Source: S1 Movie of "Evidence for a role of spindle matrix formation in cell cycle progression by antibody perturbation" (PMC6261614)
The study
The authors film fluorescently tagged proteins in living syncytial Drosophila embryos, in which many nuclei share one cytoplasm. They study the spindle matrix, a membrane-less protein assembly that embeds the microtubule spindle, and its relation to cell cycle proteins, using injected antibodies or colchicine.

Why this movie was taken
It is part of testing antibodies against spindle matrix proteins. The embryo was injected at interphase with mAb 6H11, a monoclonal antibody against the spindle matrix protein Chromator. It expresses Chromator-GFP (green) and the histone H2Av-RFP (red, marks chromosomes). Three panels show the same field: merge (left), green channel (middle), red channel (right). Confocal time-lapse; filming starts in the mitosis following injection, at the beginning of anaphase according to the caption (metaphase according to the related figure legend). The printed clock runs from 0 to about 23 min 16 s over 350 frames, about 4 s apart; the caption gives 23 min 12 s. No scale bar is given.

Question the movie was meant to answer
After injection of the Chromator antibody, how do Chromator's distribution and the chromosomes behave over time, and how do the nuclei proceed through the cell cycle?

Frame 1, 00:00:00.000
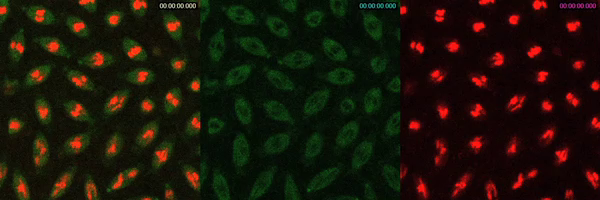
This is the cortex of a syncytial fly embryo, where dozens of nuclei share one cytoplasm and divide nearly in step, alternating S phase and mitosis within minutes and without cytokinesis. Chromator is normally a nuclear, chromatin-associated protein in interphase. As mitosis begins, it moves into the spindle matrix, an assembly without a membrane that surrounds the microtubules and is thought to concentrate spindle and cell cycle factors. After anaphase, it normally returns to the daughter nuclei as they re-form and decondense. The injected antibody binds Chromator, so the experiment asks which of these steps fail when the protein is blocked.

The nuclei are now in mitosis, so the antibody did not stop them from entering it. Chromator-GFP fills tapered, spindle-shaped territories, showing that the matrix has assembled, and it is weaker where the chromosomes lie. The few round profiles are probably spindles seen end-on.

H2Av-RFP shows condensed chromosomes, but few form a clean metaphase plate. Most are irregular clumps, and some are split into two masses or into strands stretched along the spindle. This could be early anaphase caught at different tilts, or poor alignment caused by the antibody. One frame cannot separate these; clean separation toward the poles would favour the first.

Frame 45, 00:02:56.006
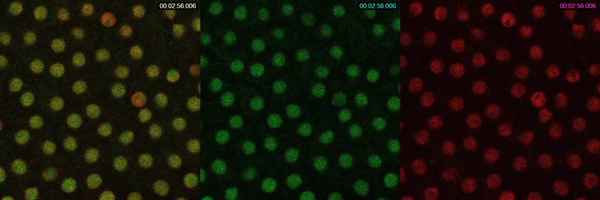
The nuclei complete mitosis and re-form interphase daughters in under three minutes, so the antibody has not blocked mitotic exit. Within about 30 s the chromosomes separate poleward along lengthening spindles, which favours early anaphase as the explanation for most of the irregular clumps seen earlier. By one minute the chromatin is compacted at opposite poles, while Chromator remains in the central spindle between sisters and then largely disperses.

From about two minutes Chromator re-accumulates in the daughters as H2Av rounds up, spreads and dims. This probably reflects envelope closure and renewed nuclear import, with chromatin binding retaining the protein. The lower part of the field leads slightly, as expected of a mitotic wave. The antibody has therefore not prevented Chromator's relocalisation so far.

A few nuclei behave differently. Some chromatin trails between sisters late in division. Two interior nuclei end with H2Av about 1.4 times brighter than their neighbours and clearly less Chromator. Both trace back to round profiles at the start: one fades from the section and returns, and the other stays in view as a single compact mass that never visibly splits. It may have failed to separate its chromosomes, though a spindle seen end-on would also hide its second daughter below the section. Any widespread block must come later.

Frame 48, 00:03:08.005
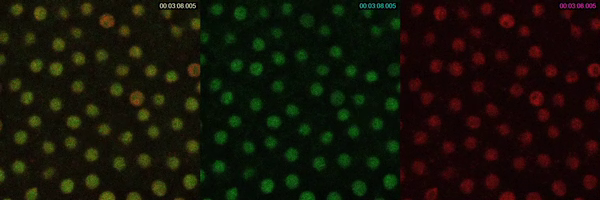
The daughter nuclei stay in early interphase over these 12 seconds, with Chromator still held inside nearly all of them and H2Av diffuse, so neither envelope integrity nor Chromator retention has visibly failed. Many profiles become slightly smaller and dimmer in both markers at the end, which fits nuclei shifting relative to the focal plane better than protein loss.

The exceptional nuclei persist: they are larger, rich in H2Av and poor in Chromator. A third at the edge of the field becomes broader and brighter as its neighbours shrink, so it probably lies at a different depth. Stacked sisters, which I suggested earlier, explain these poorly, because overlap should raise both markers. They more likely carry extra chromatin after failed separation, or lag in recovering Chromator. In other syncytial embryos, defective nuclei sink from the cortex, but that is not shown here. One nucleus also keeps a chromatin tail, consistent with an unresolved bridge. Whether the antibody causes these defects remains open.

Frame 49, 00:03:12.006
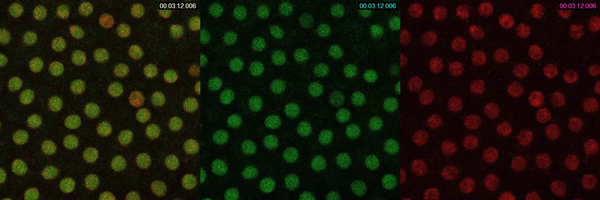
The nuclei remain in early interphase, and nothing in their cell cycle state has visibly changed. Nearly all regain broader, round profiles and stronger Chromator and H2Av signals together within four seconds. Read literally, a typical nucleus would have gained about a tenth in diameter, or roughly a third in volume, which is far too fast for growth by import, so the nuclei have almost certainly returned to the focal plane. This supports the earlier view that the dimming was not protein loss: Chromator is still retained throughout these nuclei. The H2Av-rich nucleus at the edge of the field fades as its neighbours recover, consistent with its lying at a different depth.

Two interior nuclei remain poor in Chromator and rich in H2Av, so focus alone does not explain that imbalance. They now nearly match their neighbours in size, so part of their larger size was focal, but the clearer one is still about 1.4 times as bright in H2Av. Extra chromatin after a failed separation therefore remains possible. The H2Av-dense patch inside one instead suggests incompletely decondensed chromatin, probably with delayed or impaired Chromator recovery.

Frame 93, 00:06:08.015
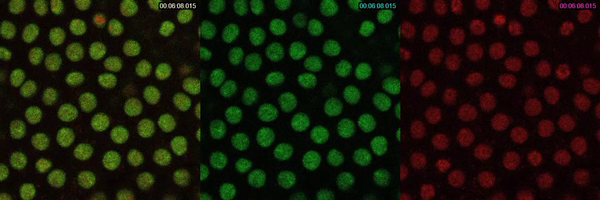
The daughter nuclei progress through interphase: they enlarge steadily until about five minutes, then more slowly, gaining nearly a fifth in diameter. Unlike the earlier four-second jump, this gradual growth is probably real, driven by nuclear import and chromatin decondensation. Chromator strengthens and fills nearly all nuclei, while H2Av stays diffuse and becomes more even. The bound antibody, if present, has therefore not prevented nuclear accumulation or growth. Most nuclei show no chromosome condensation yet, but it is too early to call this an arrest.

The Chromator-poor nuclei do not catch up, which weakens my suggestion of simple delay. One interior nucleus fades in both markers over about two minutes while its neighbours grow, leaving a gap. It is probably sinking from the cortex, as damaged nuclei do in other syncytial embryos, though its descent is inferred. Another shrinks into a compact, H2Av-bright body. A few other small nuclei become H2Av-rich yet keep Chromator, so they may be newly faltering.

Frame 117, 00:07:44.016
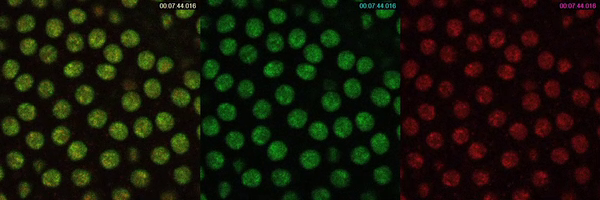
The main nuclei are probably beginning chromosome condensation, moving from interphase toward prophase. Over these 96 seconds H2Av gradually changes from nearly even to a coarser, brighter mottle, while most nuclei still widen by about 5%, so growth and early condensation overlap. Chromator becomes grainier too, and many bright patches coincide with H2Av, as expected if it remains on compacting chromatin. Pixel noise contributes to the texture, so distinct chromosome threads are needed to confirm this. Chromator stays sharply confined to these nuclei, with no spindle-shaped matrix, so there is no sign yet of mitotic redistribution. The antibody has not visibly stopped this early step.

The small H2Av-rich nuclei I called newly faltering mostly do fail: several shrink into irregular remnants and fade in both markers within about a minute, while neighbours stay bright. The compact H2Av-bright body also fades. Loss of both markers together fits sinking from the cortex, probably after defective division, better than selective Chromator loss, though one focal plane cannot show their descent.

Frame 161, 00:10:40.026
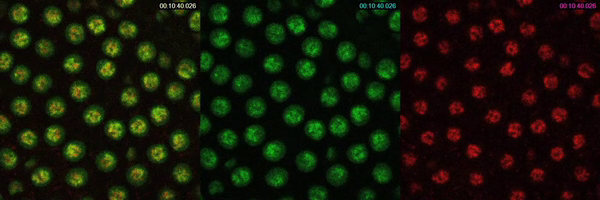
The main nuclei enter clear prophase, which confirms the condensation I could only call probable before. H2Av resolves first into coarse patches and then, from about nine minutes, into thick, bright clumps and short threads separated by dark gaps. The chromatin also draws inward from the nuclear edge, while the nuclei keep nearly their full diameter and become rounder. The antibody has therefore not blocked chromosome condensation.

Chromator now occupies two places: bright patches that overlap the condensing chromosomes, and a dimmer zone extending beyond them to the nuclear boundary. Part of it has probably been released into the nucleoplasm, or left there as chromatin contracted. Its sharp, round limit suggests the envelope still confines it, and no spindle-shaped matrix has formed. Whether the nuclei can go on to break down their envelopes and align chromosomes is now the key test.

The remaining interior Chromator-poor nucleus fades, and another near the edge of the field shrinks and dims in both markers, so nuclear loss from the imaged plane continues.

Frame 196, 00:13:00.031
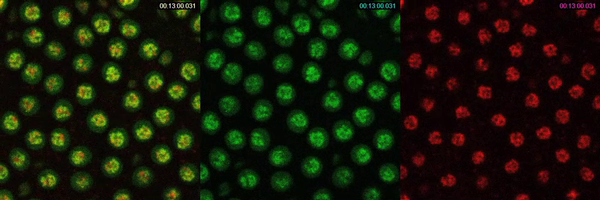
The main nuclei remain in prophase, and condensation advances only modestly over these 140 seconds. H2Av goes from short threads and clumps to a slightly tighter, more sharply bounded cluster, which in many nuclei sits off centre. Chromator still overlaps this cluster and also forms a clearer, dimmer surrounding zone, probably a soluble pool left as the chromatin pulls inward. That zone keeps a round edge and nuclear diameter barely changes, so the envelope probably still retains Chromator, although fine leakiness to smaller molecules cannot be excluded.

No nucleus forms a spindle-shaped Chromator matrix or a metaphase plate. Clear chromosome threads have now been present for about four minutes, with near standstill across the whole field. This raises the possibility that the antibody delays the prophase-to-prometaphase step, perhaps by preventing the final rise in mitotic kinase activity or envelope breakdown. However, prophase length varies between syncytial cycles, so arrest is not yet shown.

The small failing nuclei persist only as faint remnants, some fading further.

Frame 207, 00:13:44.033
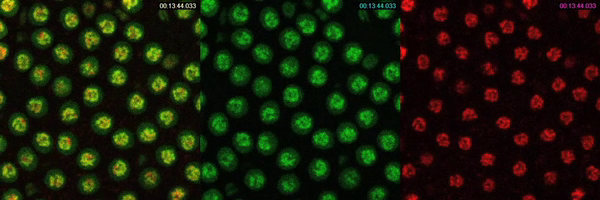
The main nuclei stay in prophase for these 44 seconds, with no visible advance. H2Av remains in compact clusters of threads, Chromator overlaps them and fills a dimmer surrounding zone, and that zone still ends at a round nuclear boundary against dark cytoplasm. No spindle-shaped matrix or metaphase plate appears, so the standstill lengthens. This adds weight to a delay or block before prometaphase, without identifying the failed step.

One nucleus offers a useful optical section: its H2Av cluster nearly disappears within about 16 seconds and then partly returns, while Chromator remains as a dim, fairly even disc. Several neighbours dim and recover around the same time, so a depth shift is more likely than decondensation. The section probably passes beside the chromatin, supporting the idea that a diffuse nucleoplasmic pool of Chromator fills the nucleus and is still retained by the envelope.

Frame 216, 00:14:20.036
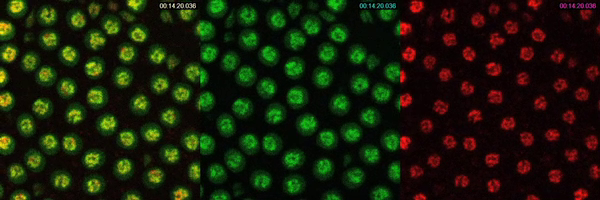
The main nuclei remain held in prophase, with no step forward in these 36 seconds. H2Av stays in compact clusters of threads overlapped by Chromator, and the dimmer Chromator pool still ends at a round nuclear edge. No matrix spreads into a spindle shape and no chromosomes align. Distinct threads have now persisted for roughly five minutes, so a delay before prometaphase is increasingly likely, though an arrest still needs longer observation.

The nucleus that had lost its H2Av cluster regains clear threads within about 15 seconds, alongside patchy Chromator, while a neighbour dims modestly. Chromosomes would not decondense and recondense so fast in one nucleus, so this supports the shift in depth I proposed. The layer of nuclei does not move as one sheet: those on one side of the field travel nearly twice as far as those on the other, so the layer crowds together by about 3% in area. Flow or contraction of the cortical cytoplasm probably carries the held nuclei passively; normal syncytial nuclei also shift collectively after mitosis (PMC8641897).

Several small failed nuclei near the field edge become more visible in Chromator, so at least some persist, probably just outside the focal plane, rather than having been destroyed.

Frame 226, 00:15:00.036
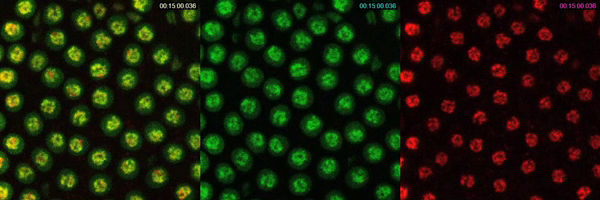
The main nuclei are still held in prophase, with no visible step toward prometaphase in these 40 seconds. Each keeps its compact, often off-centre cluster of H2Av threads inside a dimmer Chromator pool that ends at a round nuclear edge, while uneven flow keeps crowding the layer together. Threads have now lasted almost six minutes, which further supports a delay before envelope breakdown or matrix assembly, without showing which step fails.

Chromator does not coat all the chromatin equally. Several nuclei have a patch on one side of the cluster that is rich in H2Av but relatively poor in Chromator, and some patches persist throughout. These may be pericentric heterochromatin, since Chromator favours less compact interband regions on polytene chromosomes (PMC3240664) and syncytial nuclei gather their centromeres at one pole. In one nucleus this patch becomes more prominent as nearby Chromator dims, more likely because the section has reached a different depth than because Chromator is leaving chromatin, as its neighbours do not change likewise.

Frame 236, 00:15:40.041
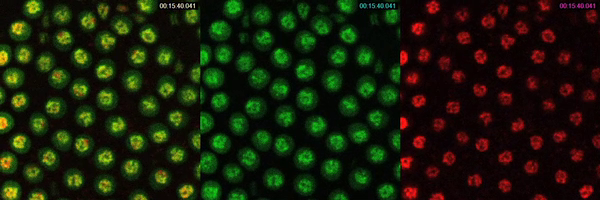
The main nuclei remain held in prophase, with no step toward prometaphase in these 40 seconds. H2Av stays in compact thread clusters, and the dimmer Chromator pool still ends at a round nuclear edge, with no spindle-shaped matrix. Threads have now lasted about six and a half minutes. The time since the last anaphase, roughly 15 minutes, is not decisive by itself, because normal syncytial cycles lengthen to around 20 minutes by cycle 13. The long-condensed state without envelope breakdown is the stronger hint of a block.

The H2Av-rich, Chromator-poor patches keep their side in the same nuclei as the group drifts, which supports a stable chromatin domain, possibly pericentric heterochromatin, over random fluctuation. In a few nuclei the thread cluster fades while the Chromator disc persists. H2Av also dips briefly across much of the field and partly recovers, so these are more likely depth shifts than decondensation.

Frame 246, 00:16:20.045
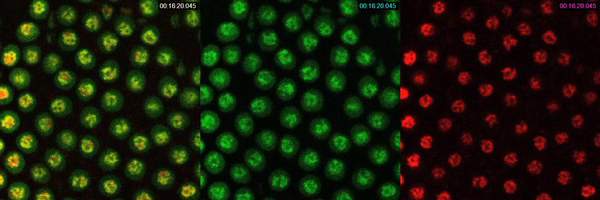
The main nuclei remain held in prophase, with no visible step toward prometaphase in these 40 seconds. H2Av still marks compact thread clusters, many forming a rosette around small dark gaps, so the chromosomes stay condensed but neither decondense nor align. The dimmer Chromator pool keeps its round limit against dark cytoplasm, which suggests that the envelope still retains Chromator and that no spindle-shaped matrix has assembled. Threads have now lasted just over seven minutes, which strengthens the case for a block before envelope breakdown, though a long delay remains possible.

The H2Av-rich, Chromator-poor patches persist on the same side of individual nuclei as the group drifts, so they remain consistent with a fixed chromatin domain. A few nuclei lose thread definition while their Chromator discs persist and neighbours keep sharp threads, again better explained by the section passing beside the chromatin than by decondensation. Nuclei near one edge of the field stay richer in H2Av, probably because they are cut at a different depth on the curved cortex.

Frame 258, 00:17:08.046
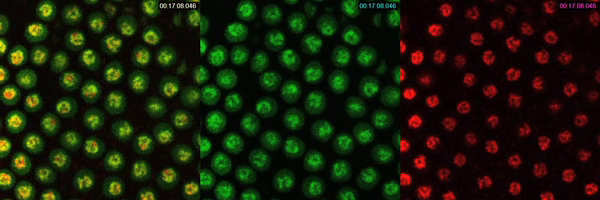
The main nuclei remain held in prophase for another 48 seconds, now nearly eight minutes after distinct threads appeared. Each H2Av cluster keeps its rosette shape and its off-centre place within its own nucleus while the layer slides unevenly, so the chromosomes are neither congressing nor decondensing. The H2Av-rich, Chromator-poor patches also hold their sides. Chromator still overlaps the threads and fills a dimmer pool with a round limit, so the envelope probably remains a barrier and no spindle-shaped matrix forms. Neighbouring nuclei have meanwhile crowded together by about 8% in spacing since 10:40, without becoming larger, so flow in the shared cortex continues although the nuclear cycle is stalled.

The field-wide standstill after a completed division suggests a reason for the timing. An intact envelope normally excludes IgG, so antibody injected at interphase may have met little nuclear Chromator until mitosis opened the nuclei, or may have entered later bound to newly imported Chromator. It could then act mainly in this cycle. The antibody is not imaged, so this is a guess, and without a control injection here, general injection damage is not excluded.

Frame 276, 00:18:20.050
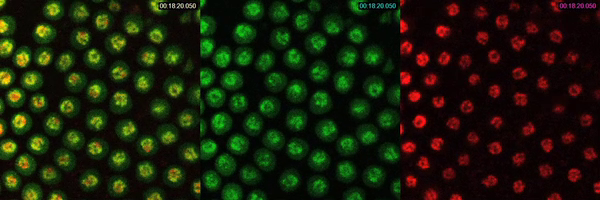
The main nuclei remain held in prophase, with no visible step forward or back in these 72 seconds. H2Av still marks compact, off-centre rosettes of threads, and the dimmer Chromator pool around them ends at a round edge against dark cytoplasm, so the envelope probably still confines it. No nucleus builds a spindle-shaped matrix or aligns its chromosomes. The crowding of the layer stops during this interval, and neighbour spacing is almost unchanged from start to end.

Threads have now lasted roughly nine minutes, whereas in an uninjected embryo from the same study nuclei go from mottled chromatin to spindles in about four to five. Arrest is therefore becoming more likely than simple delay. The absence of decondensation suggests that the nuclei keep enough mitotic kinase activity to hold chromosomes compact but do not complete entry; this is a guess, since no kinase or envelope marker is imaged.

One nucleus that showed mostly a diffuse Chromator disc gradually regains its thread cluster as its neighbours stay the same, again best explained by a changing section depth. The H2Av-rich, Chromator-poor patches largely keep their sides.

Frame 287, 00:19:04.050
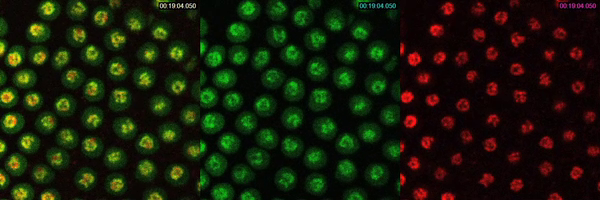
The main nuclei remain held in prophase, with no visible step toward prometaphase or back to interphase in these 44 seconds. H2Av still marks compact rosettes of threads, and the dimmer Chromator pool around them keeps its round limit against dark cytoplasm. The envelope therefore probably still confines Chromator, and no spindle-shaped matrix forms. Distinct threads have now lasted nearly ten minutes, which adds to the case for arrest.

The layer as a whole does change. It now moves back the other way and spreads, so that neighbours separate by about 4%, and practically every nucleus widens by about 3% while its chromatin stays compact. Nuclei may be swelling by continued import, or flattening as the cortex around them stretches; one section cannot separate these.

No nucleus runs ahead of the others, although the previous division crossed this field with a slight wave. If entry were only slowed, the leading side might be expected to break through first, so the uniform hold fits a block shared by all nuclei slightly better, though a field this small could hide a short lag. The H2Av-rich, Chromator-poor patches keep their sides.

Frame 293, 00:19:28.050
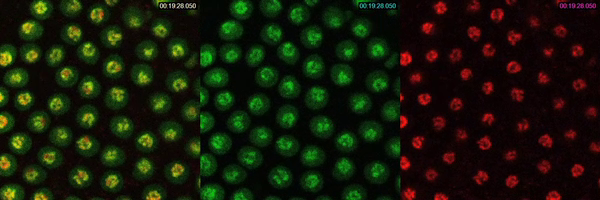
The main nuclei remain held in prophase over these 24 seconds. H2Av still marks compact rosettes of threads, and the dimmer Chromator pool keeps its round edge, so the envelope probably still confines it and no spindle-shaped matrix forms. Distinct threads have now lasted about ten minutes, which adds slightly to the case for arrest. The layer goes on spreading, by about 7% in area, and most nuclei widen by a further 2%.

One nucleus loses much of its thread signal within about eight seconds and stays dim in H2Av, while its Chromator disc persists and adjacent nuclei keep sharp rosettes. That is again more likely a section passing beside the chromatin than one nucleus decondensing alone.

Chromatin does not visibly rotate within most nuclei over these seconds: the off-centre clusters and their H2Av-rich, Chromator-poor patches keep their sides. Over the longer hold, however, a typical patch has turned by about 50 degrees around its cluster since 14:20. The chromosomes could be loosely attached to the envelope or turning slowly, or the section could have changed depth, so the patches do not show firm tethering.

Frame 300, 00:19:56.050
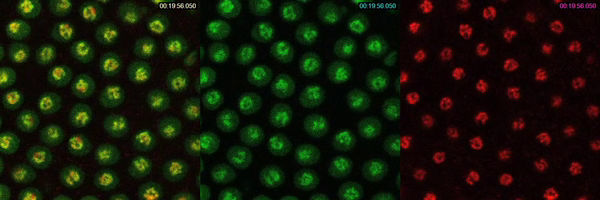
The main nuclei remain held in prophase, with no visible step toward prometaphase or back to interphase in these 28 seconds. H2Av stays in compact thread clusters, and the dimmer Chromator pool keeps its round limit, so the envelope probably still confines it and no spindle-shaped matrix forms. Distinct threads have now lasted about ten and a half minutes, which adds a little to the case for arrest.

The held nuclei keep their neighbours but not their spacing: those on one side travel about three times as far as those on the other, neighbours move about 4% apart, and most nuclei widen by nearly 2%. They nevertheless spread as an ordered layer rather than clumping or scattering. In other syncytial embryos, such order depends on microtubules and cortical actin, so that cytoskeleton is probably still working. This argues modestly against general collapse from injection damage and for a more specific block at mitotic entry, though neither filament is imaged here.

The nucleus that recently lost its thread signal remains dim in H2Av with its Chromator disc intact, and the H2Av-rich, Chromator-poor patches keep their sides.

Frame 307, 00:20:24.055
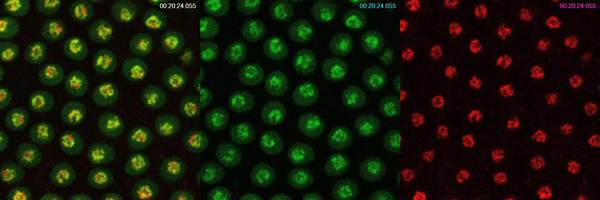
The main nuclei remain held in prophase, with no visible step toward prometaphase or back to interphase in these 28 seconds. H2Av stays in compact rosettes of threads, and the dimmer Chromator pool keeps its round limit against dark cytoplasm, so the envelope probably still confines it and no spindle-shaped matrix forms. Distinct threads have now lasted about eleven minutes. The layer spreads by another 6% in area, and nearly all nuclei widen by 2 to 3%, while the thread clusters stay compact.

Several nuclei that were faint in H2Av regain clear threads, after a brief dip in some neighbours. In the same interval, H2Av-rich, Chromator-poor patches become more prominent in several nuclei, most staying on roughly their own side of the cluster. Simultaneous change in separate nuclei fits a small shift in section depth better than new loss of Chromator from chromatin. If so, the patches probably lie at a similar depth in these nuclei, which would fit pericentric heterochromatin gathered at one nuclear pole, though no centromere marker is imaged to confirm it.

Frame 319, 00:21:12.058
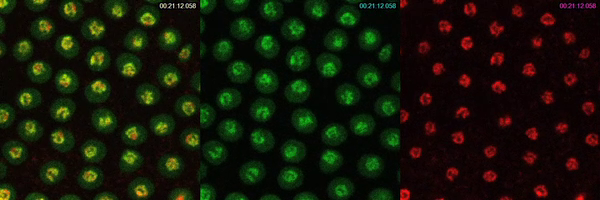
The main nuclei remain held in prophase, with no visible step toward prometaphase or back to interphase in these 48 seconds. H2Av stays in compact rosettes, and the dimmer Chromator pool keeps its round limit, so the envelope probably still confines it and no spindle-shaped matrix forms. Distinct threads have now lasted nearly twelve minutes.

The layer of nuclei keeps spreading unevenly: those on one side of the field travel about twice as far as those on the other, so area grows by about 6% while neighbours stay the same. Nearly all nuclei widen by a further 2%, and their thread clusters lie more clearly to one side of the enlarging Chromator pool. Flow or stretching of the cortical cytoplasm fits this motion, but its driver is not visible.

One small, irregular nucleus at the field edge gains H2Av and Chromator signal together, probably by rising into the section, so at least some faltering nuclei persist. A full-sized nucleus on the opposite side gradually loses thread brightness, probably another depth change.

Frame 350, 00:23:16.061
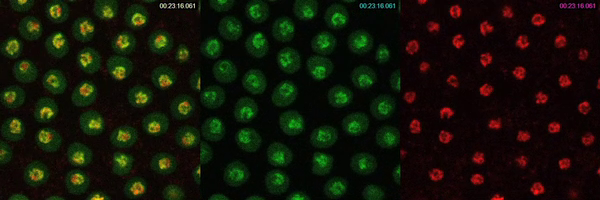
The main nuclei are still in a prophase-like state when filming ends, about 23 minutes after anaphase and about 14 minutes after distinct threads appeared, so arrest is now the best reading. H2Av remains in compact rosettes and horseshoes, and the dimmer Chromator pool keeps its round or oval limit. The chromosomes have neither aligned nor decondensed, and no spindle-shaped matrix has formed. The nuclei themselves are not static: since 18:20 each tracked nucleus has widened by 10 to 25%, typically 15%, as neighbours moved about a fifth farther apart, while the chromatin clusters hardly widened. Continued import or flattening with the spreading cortex could each contribute.

The H2Av-rich, Chromator-poor patches are not fixed: one fades as another appears in a nearby nucleus, and a typical patch has turned by about 60 degrees since 14:20. Depth changes or slow turning of chromatin could explain this.

Across the movie, nuclei already dividing completed mitosis, recovered Chromator, grew and condensed chromosomes, then stalled before visible matrix assembly. This fits a need for Chromator at mitotic entry, probably upstream of or at envelope breakdown. Without envelope, kinase or control-injection data here, the failed step and antibody specificity remain unproven.

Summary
Syncytial nuclei divide nearly in step in a shared cytoplasm. Chromator alternates between interphase nuclei and a membrane-less spindle matrix. At 0 min, Chromator filled spindle-shaped territories and was weaker where the chromosomes lay. Chromosomes separated within about 30 s, and by 3 min most daughters had re-formed and recovered Chromator. They widened steadily until about 5 min and more slowly until about 9 min, while a minority stayed poor in Chromator or shrank and faded. From about 6–8 min H2Av became mottled, and distinct threads formed by about 9–10 min. Chromator then occupied two places: bright patches on condensed chromatin and a dimmer pool with a round limit, probably held by the envelope. This state lasted until 23:16, with no metaphase alignment, decondensation or spindle-shaped matrix. The layer crowded together until about 17 min, then spread from about 18:20, and nuclei widened by about 15% as it did so. The nuclei apparently condensed chromosomes but could not complete mitotic entry.

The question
The movie answers the descriptive question clearly. After finishing the mitosis under way (0 to about 3 min), the nuclei passed through an apparent interphase, condensed their chromosomes and stalled in a prophase-like state until filming ended. At 0 min Chromator spread through the matrix; at 15:00, 19:04 and 23:16 it remained brightest on chromatin, with only a dim, nucleus-shaped pool around it. Its release from chromosomes therefore looks incomplete, and matrix assembly failed. The cause is answered only partly here, but companion movies of the same study help. An embryo given an unrelated anti-GST antibody completed a full further cycle and entered another mitosis, and uninjected nuclei went from mottled chromatin to spindles in about 4–5 min, which argues against ordinary timing or injection alone. In another embryo given this antibody, Ran stayed in a nuclear rim and tubulin stayed outside most nuclei to 41 min, so an intact barrier is likely. The failed molecular step remains open, and a very long delay cannot be excluded.

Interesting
1. Held nuclei enlarge while chromatin stays compact, almost entirely after 18:20 and while neighbours move about a fifth farther apart. The timing suggests a link to cortical spreading, but import behind an intact envelope may also continue. The widening is fairly certain, its cause is not. Measure volumes in z-stacks with an import reporter, a lamin marker and labelled dextran.

2. Some chromatin is H2Av-rich but Chromator-poor, as at 15:00 and 19:04. It may be pericentric heterochromatin, from which Chromator is partly excluded. The imbalance is fairly certain, but its identity is not, and a typical patch turns by about 60 degrees over nine minutes. Image HP1 or CID with Chromator in three dimensions, in control and injected embryos.

3. A minority of nuclei became Chromator-poor, H2Av-rich or small after division, and many faded by 7:44. One of the H2Av-rich nuclei never visibly split during anaphase. They may be damaged nuclei leaving the cortex; some persisted near the field edge. The fading is clear, but sinking, failed division and an antibody cause are guesses. Track nuclei in depth with a DNA-damage marker, comparing control IgG injections and nuclei that had chromatin bridges.

